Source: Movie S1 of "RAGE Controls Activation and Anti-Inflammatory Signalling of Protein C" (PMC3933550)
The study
The authors use intravital microscopy of cremaster muscle venules in anaesthetised mice to test whether the receptor RAGE has a part in how protein C and activated protein C act on leukocyte recruitment. They compare wild-type and RAGE-deficient mice in trauma- and TNFα-induced inflammation.

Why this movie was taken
It is the wild-type control, without protein C or activated protein C. The mouse received TNFα (500 ng, into the scrotum) 3 h before imaging; the cremaster muscle was then surgically exposed, spread over a cover glass and superfused with warm buffered saline. Single greyscale panel, upright microscope, 40x saline immersion objective, CCD camera and video recorder; no fluorescent marker is described. The filmed venule is 28 µm in diameter; it is not labelled in the frames. The authors count a leukocyte as adherent if it stays firmly attached for more than 30 s. A date and clock are printed at the bottom (first frame apparently 13:03:28:78). No scale bar or frame interval is given. The last frame is blank.

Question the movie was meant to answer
How do leukocytes behave in a TNFα-stimulated venule of an untreated wild-type mouse?

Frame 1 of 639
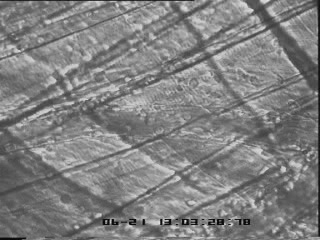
The cremaster is a thin sheet of striated muscle, supplied by arterioles, capillaries and postcapillary venules. In venules, endothelium is the gateway for leukocytes. From other work, TNFα makes endothelial cells express E-selectin, more P-selectin and ICAM-1. Selectins catch passing leukocytes, mostly neutrophils, and let them roll slowly; chemokines and E-selectin signalling then activate β2 integrins such as Mac-1 and LFA-1, which bind ICAM-1 and, in proposed models, RAGE, and arrest the cell. This untreated wild-type mouse, with RAGE intact, sets the baseline against which protein C, activated protein C and RAGE loss are judged.

Three hours after TNFα, the tissue should be well into this response. Muscle fibres fill the field, some finely striated, with dark seams between them and darker bands crossing obliquely that may be vessels or fibres of another layer. Bright, rounded bodies of plausible leukocyte size cluster beside the dark region at the lower edge of the muscle and are scattered elsewhere, but without a label they could be leukocytes, other interstitial cells or fat droplets. A single frame cannot show which structure carries blood, or separate rolling, adherent and emigrated cells; movement, and arrest beyond 30 s, must decide.

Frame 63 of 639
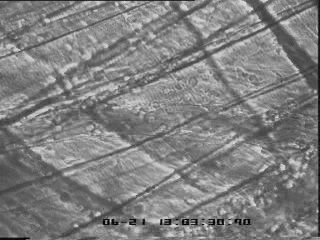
Leukocytes in the venule are already rolling slowly, each at its own pace. The vessel runs across the middle of the sheet beneath the muscle fibres: two fine edges, about 28 µm apart if the lumen is the filmed one, enclose a smooth channel. Inside it, fine lengthwise streaks change from moment to moment, as expected of red cells blurred by fast flow; the surrounding tissue shows no such streaks.

Over 2.1 s on the clock, and measured against the muscle, a round cell near the lower edge advances about 3 µm, another farther along about 2 µm, and a faint ring-shaped cell near the upper edge about 7 µm. All go the same way along the vessel, at roughly 1–4 µm/s, while one mid-channel cell hardly moves. At the 2.2 mm/s centreline flow measured in such venules (PMC3203087), a free cell would travel millimetres. In TNFα-treated cremaster, slow rolling depends on E-selectin and the integrins LFA-1 and Mac-1 (PMC4411303), so these cells are probably held back by such bonds. Other round bodies do not move, and 2 s cannot tell arrest from a pause.

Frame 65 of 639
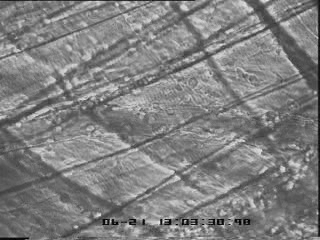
No leukocyte event can be read from this interval. The clock advances by only about 0.08 s, and the recognisable round bodies, both along the probable venule and clustered beside the muscle edge, stay in place. At TNFα-typical rolling speeds of a few micrometres per second, known from other work, a leukocyte would move well under 1 µm in this time, so rolling and firmly adherent cells would look the same.

What changes is the sharpness of the muscle: fine striations and folds become crisper across several fibres at once, and a faint rounded outline shows near the right end of the channel. Because many structures change together without moving apart, the muscle sheet probably shifted slightly through the focal plane, perhaps with breathing, pulse or superfusion. The outline is therefore not evidence that a leukocyte has just been captured, and fading bodies need not have detached.

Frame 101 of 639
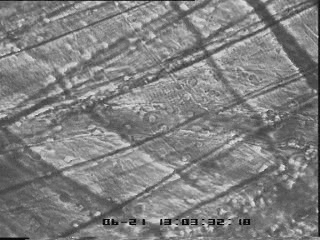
Slow rolling continues in the venule, and leukocytes probably occupy the tissue around it too. In 1.2 s on the clock, the ring-shaped cell near the upper edge moves on by about 4 µm and the round cell near the lower edge by 1–2 µm, both in the same direction, while the clearest mid-channel cell moves by much less than its own diameter. Neighbouring leukocytes on one stretch of endothelium therefore differ in how tightly they are held, which would fit different numbers of selectin and integrin bonds.

As focus settles, several outlines of similar size sharpen beneath the muscle fibres, some in the channel and others well outside it. The outlying ones could be neutrophils that had already emigrated, plausible 3 h after TNFα, but resident cells or cells in unseen vessels would look the same. They appear where they stay, which points to focus rather than fresh capture, and no cell is seen crossing the wall.

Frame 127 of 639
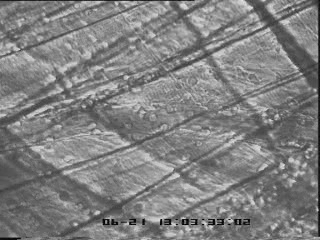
A further leukocyte probably enters the view rolling faster than its neighbours: a faint outline upstream in the channel advances along the vessel at about 10 µm/s. The ring-shaped cell near the upper edge also moves on at a few micrometres per second before it fades. Both travel the same way, so this is probably the direction of flow.

The clearest mid-channel cell and the round cells nearer the lower edge shift by less than about 2 µm in 0.84 s on the clock. They are rolling very slowly or pausing, as cells held by both E-selectin and β2 integrins do in other work (PMC4411303); arrest cannot be called in so short a time. Several small outlines become distinct part-way through and then stay put, probably as focus reaches another depth. The cluster beside the muscle edge does not rearrange.

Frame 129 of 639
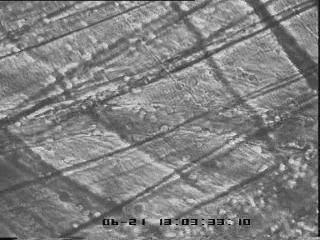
The leukocyte-like bodies in the venule show no recognisable capture or detachment. Only about 0.08 s passes on the clock, and the clearest body and its neighbour toward the lower edge keep their places, as does the cluster beside the muscle edge. Even this short step argues against free transport: at about 1 mm/s, a typical venular blood speed in other work, a cell would travel some 80 µm. A neutrophil rolling at 1–5 µm/s would move less than half a micrometre, so slow rolling and integrin-mediated arrest look alike over such a step.

Some outlines in and above the channel soften while muscle detail elsewhere changes sharpness, with little sideways movement. The sheet has probably shifted slightly in depth, so fading cells need not have let go.

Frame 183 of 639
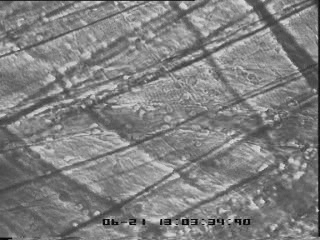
A slowly rolling leukocyte lets go of its hold and surges forward. The clearest mid-channel cell, which had crept only a few micrometres in over 4 s, advances about 14 µm along the vessel within some 1.5 s, in two quicker spurts with a slower stretch between. It swings slightly toward the upper wall and back, then slows again. It can be followed through the change in focus, and the muscle and the irregular body by the upper wall stay still, so this is one cell moving rather than two cells at different depths.

The earlier near-standstill was therefore a pause and not firm arrest. Loss of some load-bearing bonds would explain such a jump: in flow chambers, breaking a single tether makes a rolling neutrophil leap forward (PMC4928115), though no tether can be seen here. The cells nearer the lower wall creep on at only about 1 µm/s, while a faint outline behind the surging cell rolls at roughly 10 µm/s.

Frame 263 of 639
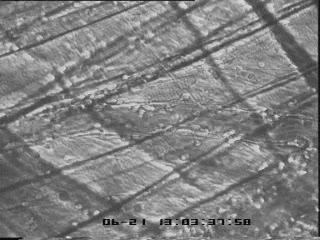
At least five leukocytes roll slowly along the venule together. Over 2.7 s on the clock, the round mid-channel cell advances about 9 µm, or 3 µm/s, while four others, near the lower wall and farther along, advance about 2–3 µm each, or roughly 1 µm/s. All move in the same direction against a muscle sheet that stays put. Speeds of about 0.5–1.5 µm/s have been measured for neutrophils rolling on E-selectin with or without ICAM-1 in flow chambers (PMC4411303, PMC5098908), so E-selectin and partly activated β2 integrins are a likely brake.

A fainter cell rolls past the mid-channel one at about 10–15 µm/s, so cells on the same wall can be held very differently. The irregular body by the upper wall, a dim round body in mid-channel and a row of bodies at the lower wall do not travel. They could be arrested leukocytes or structures outside the blood.

The rounded cell well outside the channel sharpens and fades in one spot, so the sheet moves in and out of focus, and cells that vanish need not have detached.

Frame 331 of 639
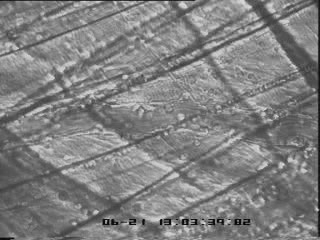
Blood flow in the muscle capillaries suddenly slows. About 1.3 s into the interval, narrow seams between fibres that had looked smooth turn into rows of beads, and the beads move: red cells in single file slide along the capillary that crosses over the venule, at first too fast to resolve, then at about 15 µm/s and still slowing. A second capillary slows at nearly the same time. Before this the cells went by too fast to be seen singly, which is why the seams looked smooth; focus alone would not make beads travel. A shared upstream cause, such as arteriolar constriction, is likely: in hamster skeletal muscle, rhythmic arteriolar closure stops flow in whole groups of capillaries (PMC6345695). A plugged feeding vessel is another possibility.

In the venule, the round mid-channel cell rolls another 5 µm or so, about 2 µm/s. The faster cell that had passed it brakes to about 5 µm/s beside another slow roller, and the cells near the lower wall creep on. No cell has been seen to stop for good.

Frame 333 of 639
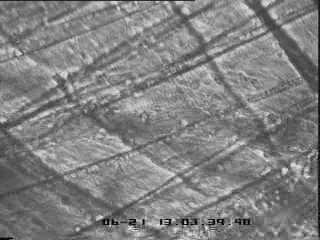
The muscle sheet itself moves: within about 0.08 s on the clock, fibres, seams, crossing bands and the cluster beside the muscle edge all slide together by roughly one leukocyte diameter. So fast and nearly uniform a shift suits a passive tug, probably from a breath, though a bump to the preparation is possible. A local fibre twitch should distort its neighbours more.

The brightest round leukocyte in the venule travels with the muscle and keeps its place beside the seam, so the tug did not sweep it off the wall. That fits a cell bonded to endothelium, but over so short a time it cannot separate slow rolling from integrin-mediated arrest.

The whole view softens with the movement, so fading outlines below the channel and the fainter beading in the capillaries say nothing about detachment or red-cell flow. Because the displacement is shared by every structure, it does not count against rolling measured relative to the muscle.

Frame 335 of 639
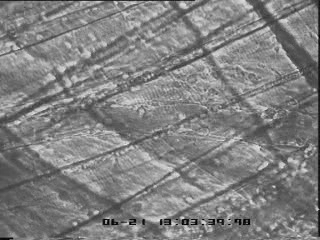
The muscle sheet springs back. Within about 0.08 s on the clock, the fibres, seams and round bodies return to within about half a micrometre of where they were before the tug, so the tissue was pulled and released in a fraction of a second, as a breath might do. The leukocytes come back with it: the brightest round cell is again beside its seam, so the jolt did not break its hold on the wall.

Two fine, continuous lines now bound the smooth channel beneath the fibres over much of its length. They are probably the endothelium and its basement membrane, about 28 µm apart. Rounded outlines sit at the lower line, where adherent leukocytes would be, and a grainy outline near the right end resolves into adjoining outlines, probably several cells. They sharpen together with the walls, so focus, not capture from flow, most likely reveals them.

Red cells in the capillaries stay resolved as beads, so flow there remains slow. Rolling cannot be judged over so short a step.

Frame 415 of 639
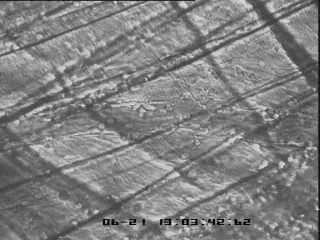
Capillary red cells come to a near standstill and then restart abruptly. In the capillary crossing the venule, the single-file cells slow until they hardly move for about a second; some 1.8 s into this 2.6 s interval the row breaks up and the seam turns smooth again, as fast cells blur. The pause lasted almost 3 s from its start. Release of an upstream constriction, or of a plug, would fit.

Leukocytes in the venule keep rolling throughout. The round mid-channel cell advances about 4 µm, or 1–1.5 µm/s, with the two cells near the lower wall at under 1 µm/s; another farther along moves at perhaps 2 µm/s. The formerly fast cell slows from about 5 µm/s toward 1 µm/s as it nears the end of the visible stretch, which looks like braking toward arrest but is not followed long enough to prove it. The irregular body near the upper wall does not move at all, so it is either firmly held or outside the blood.

The venule walls blur, return and soften again as the tissue shifts in depth. Bodies that sharpen at the lower wall were already there, and no crossing is seen.

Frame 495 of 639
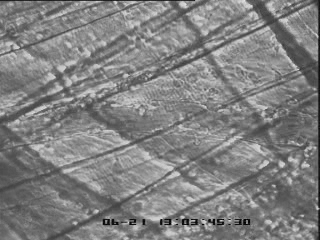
Slow rolling continues while one body stays fixed. Over 2.7 s on the clock, the round mid-channel cell and another nearer the lower wall each advance about 5–6 µm, or 2 µm/s; the rest creep at about 1 µm/s or less. The cell that had been rolling at 10 µm/s or more now moves at only about 1 µm/s. Several leukocytes thus stay on this wall for many seconds without stopping, which is how slow rolling gives a neutrophil time to sense chemokines and strengthen its integrin bonds in other work.

The irregular body near the upper wall has not moved against the muscle since the start, about 16.5 s. Integrin-mediated arrest would fit, but its shape leaves a structure outside the blood equally possible, and the time is short of the 30 s criterion. A row of bodies along the lower wall is equally still.

Late in the interval, rounded outlines sharpen above the channel and near its right end as muscle striations become crisper. Focus probably reveals these cells, so they are not evidence of fresh recruitment. No cell visibly crosses the wall.

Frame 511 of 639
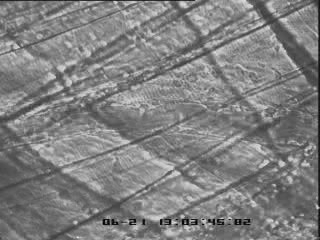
The venule wall returns to focus while the leukocyte-like bodies around it fade, which suggests that they lie at other depths. For the first 0.3 s or so, the rounded body near the lower wall and the outlines above the channel and near its right end keep their places. Within the next 0.16 s, the lower body is lost and most of the other outlines soften, while the fine lines bounding the channel sharpen. Detachment into flow could remove one cell that fast, but the simultaneous change across the sheet favours depth movement, probably a breath.

A leukocyte adhering at the vessel's widest plane should sharpen with the wall line. The lower body does not, so it probably sits on the vessel's upper or lower surface or outside it. The slow rollers also dim as the wall sharpens, so they too probably roll on the near or far surface of the vessel. Half a second is too short for their 1–2 µm/s movement to show clearly, and the irregular body by the upper wall stays in place. No crossing is visible.

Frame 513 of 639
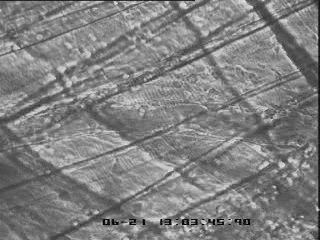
A leukocyte may be lying against the inner side of the venule's lower wall. As that wall line strengthens, an elongated body becomes distinct just inside it, with its long axis along the vessel. It sharpens with the wall, as a cell at the vessel's widest plane should, which makes it a better candidate for wall contact than the body lost in the previous step. An adherent neutrophil flattened by shear or spreading on ICAM-1 would fit, but so would a bulging endothelial nucleus or a fold of the wall.

Only 0.08 s passes on the clock. The body shows no obvious travel once visible, which argues against a free cell streaming past, but slow rolling would be undetectable. Because muscle detail and other outlines also change sharpness, focus, not fresh capture, probably reveals it. The irregular body near the upper wall stays in place; no rolling, detachment or crossing is visible.

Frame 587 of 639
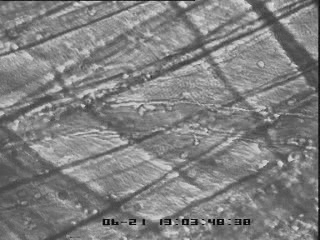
Another leukocyte probably rolls into view in the venule. As the walls blur, a faint outline upstream advances along the channel at roughly 20 µm/s for more than a second, passing two slow cells near the lower wall before it is lost. The round mid-channel cell continues at 1–1.5 µm/s and the two slow cells are now nearly still. This pattern, with faster arrivals passing slower cells, fits a TNFα-activated endothelium that catches neutrophils and holds them to different degrees.

Leukocytes probably lie outside the venule as well. Just below the lower wall, a rounded body with a narrow stalk pointing toward the vessel becomes distinct, fades and returns to the same spot. A neutrophil trailing its rear after emigration could look like this, as could two overlapping cells or a resident interstitial cell. Its coming and going with focus means it was already there, so no crossing is seen. A rounded cell well outside the channel likewise brightens without moving.

The elongated body inside the lower wall merges into a row of irregular outlines, so its identity as one adherent leukocyte is less secure. The irregular body near the upper wall still has not moved.

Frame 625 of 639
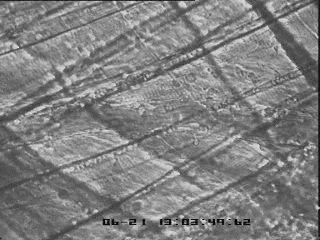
Capillary flow slows for a second time. About 0.2 s into this interval, smooth seams resolve into single-file red cells sliding at roughly 30–40 µm/s; within another half second they have almost stopped, and they are still nearly motionless at the end. The beads travel, so this is a real change in flow and not a change of focus. It comes about 10 s after the first slowing and follows the same course, which would fit rhythmic closure of a feeding arteriole, seen at about 0.1–0.25 Hz in small arterioles of hamster skeletal muscle (PMC6345695), although two episodes are too few to show a rhythm and no arteriole is in view.

In the venule the slow rollers move at only about 1 µm/s or less. Whether they slowed because venular flow also fell cannot be judged, because the blurred red cells there cannot be timed. The stalked cell below the lower wall and the irregular body by the upper wall stay in place. That body and the wall soften at the end as the outlying cell fades and surface texture sharpens, so focus, not detachment, probably hides it. No crossing is seen.

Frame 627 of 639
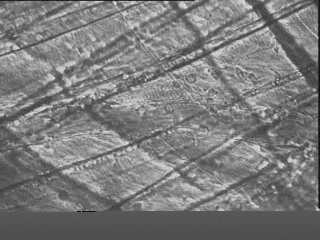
Many leukocyte-sized cells probably already lie on and around the venule. Several rounded outlines sharpen together, some near the channel's upper wall and more in the tissue beyond it toward the right, while muscle seams and fibres keep their places. Capture from flow would not add so many cells at scattered sites in one step, nominally about 0.08 s, so a focus shift most likely reveals them. Those outside the channel could be emigrated neutrophils, but resident interstitial cells or cells in unseen vessels remain possible.

The stalked cell below the lower wall stays put, and a curved outline beside it becomes more complete. Red cells in the capillaries are still resolved as beads, so flow there remains nearly stopped. Rolling cannot be judged in one short step, and no crossing is visible.

The picture is cut off below, hiding the clock and part of the muscle-edge cluster. The last readable time is only about 20.8 s after the first, so this clip has not been long enough to meet the 30 s adhesion criterion for any cell.

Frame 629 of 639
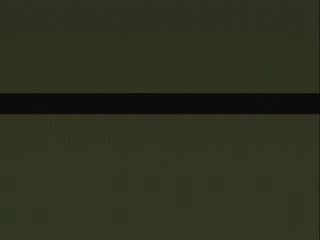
The tissue can no longer be followed: the recording gives way to a blank field, so the loss of every leukocyte, muscle fibre and vessel at once says nothing about detachment, flow or the animal's state. The cut-off picture just before was probably the recording already breaking up, so the outlines that seemed to sharpen there are weak evidence of cells.

The last readable view leaves several slow-rolling leukocytes in the venule, and other bodies that never moved at its wall and outside it. Slow rolling at about 0.5–3 µm/s is what a TNFα-activated endothelium does in other work, through E-selectin and β2 integrins (PMC4411303). With only about 20.8 s of readable clock, no cell could be followed to the 30 s adhesion criterion, and no arrest from flow or wall crossing was established. Any role of RAGE needs the comparison with RAGE-deficient mice.

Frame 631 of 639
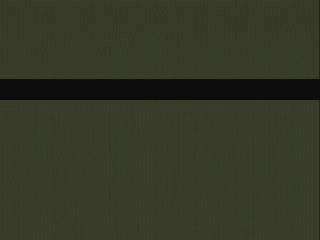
The leukocytes, venule and muscle stay out of view, so this interval says nothing about rolling, adhesion or blood flow. The dark band crossing the blank field is the recorder's lost picture signal, not a vessel, and its shift is not tissue movement.

The evidence therefore still ends with the last readable view, where several leukocytes were rolling slowly along the venule and others had not moved. The rollers probably went on creeping, and some may have arrested as their integrins engaged, but this movie can no longer test that. Whether any of the still bodies would have passed the 30 s adhesion criterion remains unknown.

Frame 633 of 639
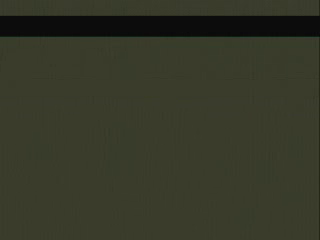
The venule, its leukocytes and the muscle remain out of view, so this interval adds no evidence on rolling, adhesion, emigration or blood flow. The only change is the position of the dark band left by the lost video signal; no trace of tissue lies behind it.

What the movie supports is therefore unchanged: several leukocytes rolled slowly along the venule for many seconds, faster ones passed them, and a few bodies at or near the wall stayed still for too short a time to be called adherent by the 30 s criterion. Some of those still bodies may be structures outside the blood.

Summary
In TNFα-treated cremaster, other work shows that venular endothelium displays selectins and ICAM-1. Neutrophils are caught, roll slowly on E-selectin and β2 integrins, then arrest and may emigrate. Here a channel beneath the muscle fibres, filled with fast-changing streaks of blurred blood, is the probable 28 µm venule.

Leukocytes rolled slowly along it, all in one direction, from the first seconds. Five could be followed for most or all of the readable 20.8 s at mean speeds of about 0.5–2 µm/s. One had barely moved for over 4 s, then surged about 14 µm between about 4 and 6 s (frames 129–183) and settled at 1–3 µm/s, about 45 µm in all. A fainter cell rolled past it at 10–15 µm/s and braked to about 1 µm/s by about 14 s. Other bodies never moved: an irregular one by the upper wall, a row at the lower wall, and a stalked cell just outside it (frame 587). At 11 s the sheet was tugged by one cell diameter and sprang back, with the leukocytes still attached (frames 333, 335). Capillary red cells slowed almost to a stop from about 10 to 13 s (frames 303–388), restarted, and slowed again at about 20 s. The blank field after that is lost signal.

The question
In this untreated wild-type venule, leukocytes interact strongly with the wall: several roll slowly, at speeds expected of E-selectin and β2-integrin bonds, while faster arrivals are slowed. The still bodies at the wall may be firmly adherent cells, but some may lie outside the blood, and 20.8 s cannot meet the 30 s criterion. Cells in the surrounding tissue could have emigrated; no crossing was seen. The role of RAGE cannot be judged from this animal alone.

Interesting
One nearly stationary leukocyte let go and leapt forward while its neighbours kept creeping (frames 129–183). Broken tethers or integrin bonds could explain this, because a broken tether makes neutrophils jump in flow chambers (PMC4928115). My confidence is high for the movement and low for the cause. Imaging labelled membrane at high speed, with and without LFA-1, Mac-1 or E-selectin blockade, would test it.

Two capillaries slowed together, and a similar slowing came about 10 s later, with red cells followed in single file (frames 303–388 and 593–625). Rhythmic arteriolar closure does this in hamster muscle (PMC6345695); leukocyte plugging is another possibility. My confidence is high for the slowing and low for the cause. Filming the feeding arteriole for minutes would test it.

A cell below the venule pointed a narrow stalk toward it (frame 587). It could be a neutrophil whose rear lagged after emigration, or a resident cell or two overlapping cells. My confidence is low. Labelling Ly6G and PECAM-1 in three dimensions for several minutes would test this.

